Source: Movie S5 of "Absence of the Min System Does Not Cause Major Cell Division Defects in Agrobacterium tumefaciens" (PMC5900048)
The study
The authors delete minC, minD, minE or the whole minCDE locus in the rod-shaped bacterium A. tumefaciens, which elongates from one pole (the new, or growing, pole), and examine cell shape, constriction sites, FtsZ position and chromosome segregation. In E. coli, MinC with MinD inhibits assembly of the division protein FtsZ, and MinE displaces MinCD from the membrane.

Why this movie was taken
It is one of several time-lapses of ΔminE cells carrying a plasmid that constitutively expresses FtsZ-GFP at a low level; wildtype cells were filmed for comparison. Cells grow on an ATGN agarose pad. Single panel: phase contrast in grey, FtsZ-GFP in green. One image every 10 min, 30 frames (about 290 min from first to last). No clock or scale bar is visible in the frames supplied.

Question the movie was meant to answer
Without MinE, where is FtsZ-GFP found as a cell grows, and how does its position relate to where, and whether, the cell constricts and divides?

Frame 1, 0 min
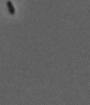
A single *Agrobacterium* cell lacking MinE is starting out on nutrient agarose, as a short rod with no visible constriction and no FtsZ-GFP focus or band bright enough to see.

Wildtype cells of this species do not elongate along their sidewalls as *E. coli* does. They insert new wall at the new pole, and FtsZ, a tubulin-like GTPase, later assembles a ring near midcell that recruits the wall-building division machinery. In *E. coli*, MinCD blocks FtsZ assembly, and MinE strips MinCD off the membrane so that inhibition stays strongest toward the poles. Without MinE, *E. coli* MinCD spreads over the membrane and division fails almost everywhere. Whether that logic holds in a cell that grows from one pole is what this movie tests: FtsZ may fail to assemble, assemble in the wrong place, or assemble without constricting.

The cell's compact, unbranched shape suggests it was born recently, though one frame cannot show this. One end looks slightly narrower and may be the new pole, but only growth will tell. The missing signal probably means FtsZ-GFP is diffuse, as expected before ring assembly, although low expression could also hide a weak structure. The surrounding pad is empty, leaving room for growth.

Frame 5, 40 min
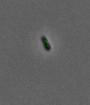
The cell is still elongating without dividing, and its FtsZ-GFP has become detectable without yet forming a clear ring. The rod has lengthened by only about a tenth and its outline shows no constriction, so over these 40 minutes it is mostly adding wall. I can't yet say which pole is growing.

Weak FtsZ-GFP appears first toward the broader end, then shifts from frame to frame, and by 40 min it lies over the middle of the cell. That could be loose FtsZ polymers gathering before a ring condenses, or simply unassembled protein in the cytoplasm. The early shifts are poor evidence that FtsZ relocates, because the file stores colour so coarsely that faint signal cannot be placed within so small a cell.

In other *Agrobacterium* cells FtsZ can sit as a focus at a pole before the midcell ring assembles (PMC13170164). No such polar focus is visible here, although this weak signal could hide one. If the central enrichment persists, losing MinE has not excluded FtsZ from the cell's middle, but a sharp, stable band would be needed to show assembly.

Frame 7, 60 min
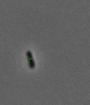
The cell is still elongating rather than dividing. The rod gains roughly another tenth in length in 20 minutes, faster than over the first 40 minutes, though at this resolution the difference in rate is soft. It widens gently toward its broader end, without the paired indentation expected of a constriction. The narrower half may hold the growing pole, but nothing marks old wall to prove it.

FtsZ-GFP has not settled into a stable ring. Its central enrichment gives way to a faint signal along most of the rod at 50 min, then returns near midcell at 60 min as a patchy zone, with both ends darker. FtsZ polymers may be assembling and dispersing before a ring matures, since FtsZ subunits turn over within seconds in other bacteria. The coarsely stored colour, which also carries signal past one side of the cell, or a focus change could produce the same fluctuation. The repeated central signal weakly suggests that MinE is not needed for FtsZ to occupy midcell.

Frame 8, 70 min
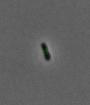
The cell is still in its elongation phase, and FtsZ-GFP still occupies its middle without forming a ring. The rod lengthens by nearly a tenth in these 10 minutes. Single steps are noisy, but growth since 40 min has clearly outpaced the first 40 minutes, as if a growth zone established itself after a slow start.

FtsZ-GFP stays around the middle while both ends remain dark. Its apparent lean to one side says little, because colour this faint is stored too coarsely to be assigned to one flank of so narrow a cell. The central position itself has now held for two consecutive frames, which is compatible with FtsZ gathering there without MinE, probably as loose, short-lived polymers, but does not yet show assembly.

One flank steps outward where the broader end begins, but the opposite flank shows no matching indentation, so this is not yet a convincing constriction.

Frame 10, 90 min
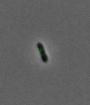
The cell keeps elongating at a fairly steady pace, about a seventh longer over these 20 minutes, and its FtsZ-GFP still has not condensed into a ring. That continues the faster growth seen since 40 min and suggests that wall synthesis is still going mainly into length, although these frames alone cannot show which pole receives it.

FtsZ-GFP stays away from both tips, but its patch is not steady. At 80 min it lies along one flank from midcell toward the broader half and spills outside the cell; by 90 min it is on the opposite flank, brightest in the narrower half. A side-to-side jump that leaves the cell outline cannot be FtsZ relocating; it comes from the coarsely stored colour. The shift along the cell's length could be real, with loose polymers reassembling nearby, but is equally uncertain.

The step beside the broader end is visible again at 90 min, still mainly on one side, and the brightest FtsZ-GFP does not coincide with it. Constriction therefore remains unproven.

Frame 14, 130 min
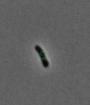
The cell is lengthening at one end, and a shallow waist is settling at a fixed distance from the other. It gains almost a fifth over these 40 minutes, so growth has not slowed, and it is now more than 80% longer than at the start. A rod usually roughly doubles before splitting, so the lack of division is not yet evidence of a block caused by losing MinE.

From 100 to 130 min the waist beside the broader lobe is about a quarter narrower than both the lobe and the narrower half. It stays the same distance from the broad tip, while the part beyond it lengthens by about a fifth. The narrower end is therefore very probably the growing pole and the broad end the old one, and the waist may mark a division site laid down early, nearer the old pole. This is still a dent rather than a deep constriction.

FtsZ-GFP has no settled address in colour. It lies mainly in the narrower half at 100 min, from midcell toward the broader end at 110 min, back in the narrower half at 120 min, and across midcell at 130 min, shifts too small and too coarsely recorded to count as relocation. Loose, turning-over polymers remain the likeliest reading, with no narrow band to suggest a mature ring. The slight bend in the rod may reflect uneven wall growth or contact with the pad.

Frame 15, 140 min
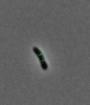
The cell is still elongating without dividing, lengthening by roughly 5% in 10 minutes, in line with its earlier pace; it is now about 90% longer than at the start. Its bend is slightly more pronounced, probably from uneven wall growth or drag against the pad.

FtsZ-GFP remains in the middle of the cell and is absent from both tips, but it now looks more patchy. A short, brighter bar lies partly across the rod in the narrower half, about a third of the way in from the growing end, and a second patch of similar strength sits at the waist beside the broader lobe. Both could be FtsZ polymers beginning to bundle across the cell, the first step toward a ring, which would mean two candidate sites at once. With signal this weak and only one frame, either could equally be noise or compression, so they need to reappear in the same places.

The waist beside the broader lobe stays shallow, and the cell does not clearly narrow at the bar. If FtsZ is assembling at either place, it has not yet driven much inward wall growth.

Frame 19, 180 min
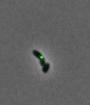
The cell divides off-centre while carrying two FtsZ assemblies at once. At 150 min FtsZ-GFP forms a bright band across the rod where the broader lobe begins, a little over a third of the way from that end, at the waist present since about 100 min. A fainter spot marks the narrower half, where the bar lay at 140 min. By 160 min both spots are about equally bright and both flanks narrow at the lobe; at 170 min the lobe swings sideways while signal remains at the junction. That pivot suggests a deep constriction or completed separation, though contact hides whether the cytoplasms have parted.

By 180 min FtsZ-GFP has largely left the junction and is brightest as a focus at the second site, now the middle of the longer compartment. So this site was chosen before the first division finished, and subunits released from the first ring may be feeding it. The short lobe shows no focus.

Without MinE, FtsZ can therefore still assemble and support constriction, but here it does so at two places, and the first lies nearer the pole that did not grow, yielding unequal compartments. One cell cannot show how often.

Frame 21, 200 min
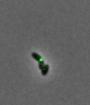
The longer daughter keeps FtsZ at the site already marked before the first division, while the two compartments now behave like separate cells. FtsZ-GFP stays as one compact focus near the middle of the longer compartment for a third consecutive frame, brighter than at 180 min. That is steadier than anything before the first division, so it is probably a bundled or ring-like structure rather than passing polymers. The outline bends there, but glare from the focus hides the true width, so these frames cannot show how far assembly has led to constriction.

The division-site end of the longer compartment now lies beside the short lobe instead of meeting it end to end. That sliding favours completed separation over a deep constriction. The stretch between focus and division-site end seems slightly longer, while the far side barely changes. This fits growth from the newly made pole, but the gain is near the measurement limit.

The short lobe carries only faint, diffuse signal at 200 min, with no focus. Unequal division may have left it less FtsZ, or less able to assemble it.

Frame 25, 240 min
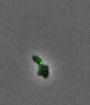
The longer daughter is growing from the pole made at the first division and is now narrow at its FtsZ-GFP assembly, so a second division seems to have been attempted. The focus keeps a constant distance from the far tip through 230 min, six consecutive compact frames in all, while the bend there sharpens. By 240 min FtsZ-GFP is dimmer and more spread. A ring coming apart would look like this, whether it is finishing constriction or giving up, and a focus change could also dim it. Glare from the focus exaggerates the narrowing, and I can't tell whether the two halves have separated.

The half nearer the first division site lengthens and pushes further alongside the short daughter, while the far half barely changes. This strengthens the case for growth from the pole made by that division, since side-wall growth should have lengthened both halves.

The short daughter also grows, by roughly a fifth in these 40 minutes, and still shows only diffuse signal, so the small share of the unequal division is alive. Losing MinE has not stopped FtsZ from assembling near the middle of this longer cell, but assembly is not yet proof of division.

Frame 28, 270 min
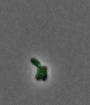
FtsZ-GFP is leaving the second site without any sign that the cell has come apart there. The bright signal beside the junction at 240 min fades by 250 min, returns only as a small spot at 260 min, and is nearly gone at 270 min. With the glare gone the neck can be judged, and it holds at about half the rod's width without deepening. The far half neither swings away nor opens a gap, unlike the quick pivot that followed the first division. FtsZ may be disassembling as constriction ends, but a stalled division that has lost its ring fits at least as well.

The half nearer the first division site keeps lengthening, and its tip now draws level with that of the short daughter. The far half changes little. That again fits growth at the pole left by the first division, and it shows no sign of a second growing pole at the neck, as a completed division would normally create.

The two side-by-side cells now carry weak, patchy FtsZ-GFP, too diffuse to assign to either one. No compartment shows a stable new assembly, so the FtsZ from the second site is probably dispersed while these cells elongate.

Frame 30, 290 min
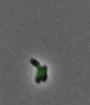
The second division has probably failed or stalled, and the longer daughter goes on elongating as what looks like one bent cell. The neck at the second site does not deepen after FtsZ leaves. It looks broader by 290 min, about two-thirds to three-quarters of the rod's width compared with half at 270 min, with no gap. Diffuse signal blurs that edge, so the broadening is tentative, but continued closure is not seen.

The half nearer the first division site keeps lengthening, and its tip now extends past that of the short daughter, where the two were level at 270 min. The far half barely changes. A single polar-growing cell extending from the pole made at the first division explains this simply.

FtsZ-GFP is diffuse along the elongating half and into the neck, without a compact focus, consistent with a dispersed pool between ring assemblies. The far half looks darker by 290 min, which could mean a sealed septum and less FtsZ, but one frame cannot distinguish that from focus or compression.

Over the movie, this ΔminE lineage assembled FtsZ at two sites: the off-centre one divided, while the one near the middle of the longer daughter held FtsZ for over an hour without visible separation. MinE therefore seems dispensable for assembly and for one division. Less reliable placement and completion are plausible, but need many cells and the wildtype comparison.

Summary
A rod-shaped *Agrobacterium* cell couples elongation to division through FtsZ, which assembles where the division machinery will build inward wall. In this ΔminE cell, elongation dominated until about 140 min. The rod grew about 90% longer, very probably from its narrower end, while FtsZ-GFP remained faint and poorly resolved. From about 100 min a shallow waist sat at a fixed distance from the broader, old end. At 150 min FtsZ-GFP formed a band there, a little over a third of the way along the cell, while a second assembly marked the narrower half. Both flanks narrowed at the waist by 160 min, and the broader lobe pivoted at 170 min, giving unequal compartments.

From 180 to 230 min, FtsZ-GFP held as a compact focus at the second site, near the middle of the longer compartment. That site looked narrow at 240 min, but its focus was nearly gone by 270 min and the neck did not deepen afterwards. Meanwhile the half next to the first division site roughly doubled in length and slid beside the short daughter. At 290 min two cells are convincing, and the longer one has a neck but no visible separation.

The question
The movie answers partly. Without MinE, FtsZ-GFP assembled at two places, which overlapped in time. The first was off-centre (band at 150 min, narrowing at 160 min, pivot at 170 min), and the sliding by 200 min makes division there convincing. The second (visible from about 140–160 min, compact focus at 180–230 min) produced a neck but no demonstrated division. The legend supplied for this movie lists multiple rings with one failed and one successful division, without saying which; the frames fit the second as the failure.

FtsZ position therefore marks where the cell narrows, but a sustained assembly does not guarantee that it divides. In the wildtype movie a single ring sits near midcell (about 45% of the length) and the cell separates there; in this cell the first ring sits at about 37%. Faint signal, coarse colour and glare from bright foci limit precision. One lineage cannot establish how often placement or completion fails, or show that MinE loss caused it.

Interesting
1. From 100 to 160 min the first division site stays at a nearly constant distance from the broad tip, while the rest of the rod lengthens. The site may have been set early and left off-centre by growth at the opposite pole. Confidence is moderate for the geometry and low for the cause. Pulse-chase labelling with fluorescent D-amino acids, alongside FtsZ imaging, would test this.

2. The second FtsZ-GFP assembly appeared before the first division finished. In the wildtype movie roughly two hours pass between one division and the next bright rings. The ΔminE cell may license two sites in overlap and divide FtsZ or its partners between them, so that one ring fails. Confidence is moderate for the sequence and low for the cause. Faster imaging of native-level FtsZ with a chromosome-origin marker, in both strains, could tell.

3. Between 200 and 290 min the far half barely grows, while the short daughter lengthens by about half and the middle compartment roughly doubles. One undivided cell growing only from the pole made at the first division would explain this; a separated far half that is lagging or short of DNA is the alternative. Confidence is moderate. Longer filming with membrane, wall and DNA labels would distinguish these.

